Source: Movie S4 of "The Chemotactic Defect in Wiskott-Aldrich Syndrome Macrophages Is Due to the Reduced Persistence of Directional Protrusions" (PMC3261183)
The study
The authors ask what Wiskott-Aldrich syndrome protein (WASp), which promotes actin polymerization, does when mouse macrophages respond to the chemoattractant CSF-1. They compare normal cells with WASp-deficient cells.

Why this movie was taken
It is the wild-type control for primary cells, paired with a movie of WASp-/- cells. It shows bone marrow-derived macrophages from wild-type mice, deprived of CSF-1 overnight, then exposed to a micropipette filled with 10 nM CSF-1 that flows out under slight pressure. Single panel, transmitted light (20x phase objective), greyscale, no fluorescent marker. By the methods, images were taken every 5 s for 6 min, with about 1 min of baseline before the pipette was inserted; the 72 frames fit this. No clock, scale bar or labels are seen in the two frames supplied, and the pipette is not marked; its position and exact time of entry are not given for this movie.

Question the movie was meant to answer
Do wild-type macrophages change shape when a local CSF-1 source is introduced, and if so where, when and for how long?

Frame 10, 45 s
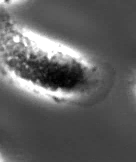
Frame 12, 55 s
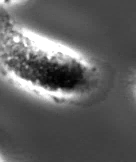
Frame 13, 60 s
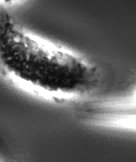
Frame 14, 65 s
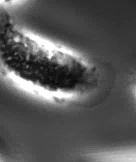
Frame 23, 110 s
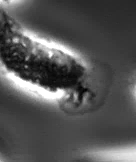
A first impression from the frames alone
The new lobe appears where the pipette image first came close, after the pipette had moved away. Seen: at 60 s the tapered end of the presumed pipette overlaps or lies beside the junction of lamella and flank. By 65 s it has moved about one and a half lamella-widths away. Small folds form at this junction by 80 s and a new lobe bulges out almost exactly there by 90 s. Inference: a close pass of about 5 s may have set the protrusion site, either as a short CSF-1 pulse with local signalling memory or as a mechanical touch. The later steady gradient may only have sustained growth. The notes credit the side facing the source, which does not separate initiation from maintenance. The resting fold nearby could instead mark a site already primed to protrude.

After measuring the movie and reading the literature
Macrophage bulges where pipette briefly came close
In one macrophage a bulge began within about 10 to 20 seconds at the spot a chemoattractant pipette had briefly approached, but the pipette's later resting place lies in nearly the same direction, so this movie cannot show that the brief visit mattered.

The test that would decide this cannot be run: there is one close pass in one cell, and the first and resting pipette tips lie in nearly the same direction from it.

The sequence itself is real. A wild-type macrophage with a steady front edge is approached by a CSF-1 pipette at 60 s. For one frame the tapered end lies beside the junction of lamella and flank; five seconds later the pipette has moved about 55 pixels away, its tip probably at or just beyond the bottom of the picture. The lower sector starts outward at 65-80 s, and folds rise at the lamella base by 80 s. Change in this region clearly exceeds the cell's own baseline by 10 s after frame 14. Drift and the light step do not explain it.

Ordinary attraction to the resting pipette predicts the same site: for three plausible resting positions the nearest edge points lie at 70-110 degrees, inside the sector that protruded. Peak growth later settles at 90-100 degrees. The resting fold was fading before the pipette arrived, so it is a poor sole cause.

Some measurements speak the other way. By one measure this cell is the fastest of five movies: about 10 s, against 35 s in S2, 40 s in S3 and beyond 50 s in S1 and S5. The published wild-type mean onset is about 73 s. None of the other movies is a matched wild-type primary cell, and tip distances differ, but early onset is what a close dose, or a touch, would give. The first movement was also largest beside one reading of the first tip. That is fragile: it depends on the outermost ray, and another reading of the tip points elsewhere.

None of the four other movies has a close pass with a large withdrawal, yet protrusions toward the pipette follow its entry. A pass is therefore not required for protrusion. Whether it can be sufficient is unknown.

Fig 4A of the source paper shows the pass as a one-frame streak at one minute with the edge rising straight after; the passages read do not discuss it. Memory of removed gradients and of pseudopod position is known in other cells, as is local inhibition after local stimulation.

Verdict: directional protrusion, as the paper reports, is most likely. What remains is a caution for this one recording: onset and site may be affected by an uncontrolled close pass. A pass on one side followed by rest on another, with tracer and a buffer control, would decide it.

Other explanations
1. Brief CSF-1 pulse chose or advanced the site, later gradient sustained it: about 20%. For: co-location and fastest onset of 5 movies. Against: tip directions confounded; apex uncertain by about 20 px, and if the dark core (88,110) is the tip the nearest edge is 60-80 deg, not the early peak; the angular shift is fragile; delivery presumably resumes from the resting tip within seconds (inference).
2. Mechanical touch or flow jet: about 5%. For: image overlap at 60 s and early onset. Against: blurred, height unknown; no visible indentation or recoil at frame 14. No buffer control.
3. Pre-primed fold or existing lamella as sole cause: about 5%. For: site borders both. Against: fold fading before entry, edge steady before entry. It may contribute.
4. Optical artefact of the pipette: about 2%. The light step inflates some frame-14 edge values, but growth is gradual, local and lasting.

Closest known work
Nearest: PMC3261183 (source, opened in passages): same movie, protrusion toward the pipette, streak plotted in Fig 4A. What it leaves is only the unseparated effect of first versus resting tip position, which this movie cannot resolve.
PMC9282860 (opened, passages): epithelial cells keep polarized EGFR phosphorylation and shape (about 40 min) after gradient removal. Same idea; differs in receptor, cell type and a 1 h stimulus with washout.
PMC7877599 (opened, passages): about 20 s memory of the last pseudopod position in Dictyostelium, memory also reported in neutrophils. Similar time scale; memory of a pseudopod, not of a cue.
PMC10553818 (opened, passages): local optogenetic PI3K gives local PIP3 and transient Rac in HL-60 cells, then local Rac inhibition, which runs against simple positive memory.
PMC4029798 (abstract only): local photoactivated Rac1 reversibly induces lamellipodial motility.
My searches found no paper on a brief CSF-1 close pass setting a macrophage protrusion site.

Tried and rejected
Growth from the resting fold as sole cause: unlikely, it was fading before entry. Drift or halo as cause of the lobe: rejected. Separating first from final tip by nearest-edge geometry: failed, sectors overlap and the final tip is off-crop. Template match for the final tip: hit its search limit in early frames. Angular shift of the early peak: not robust without the 120-deg ray. Cross-movie repeat: no comparable pass. Withdrawn from my first draft: that S5 responds within about 25 s; against its own active baseline, S5 does not exceed the null within 50 s, so it does not weaken the early-onset argument. The latency measure uses hand-chosen boxes and different reference frames; ranks are rough.

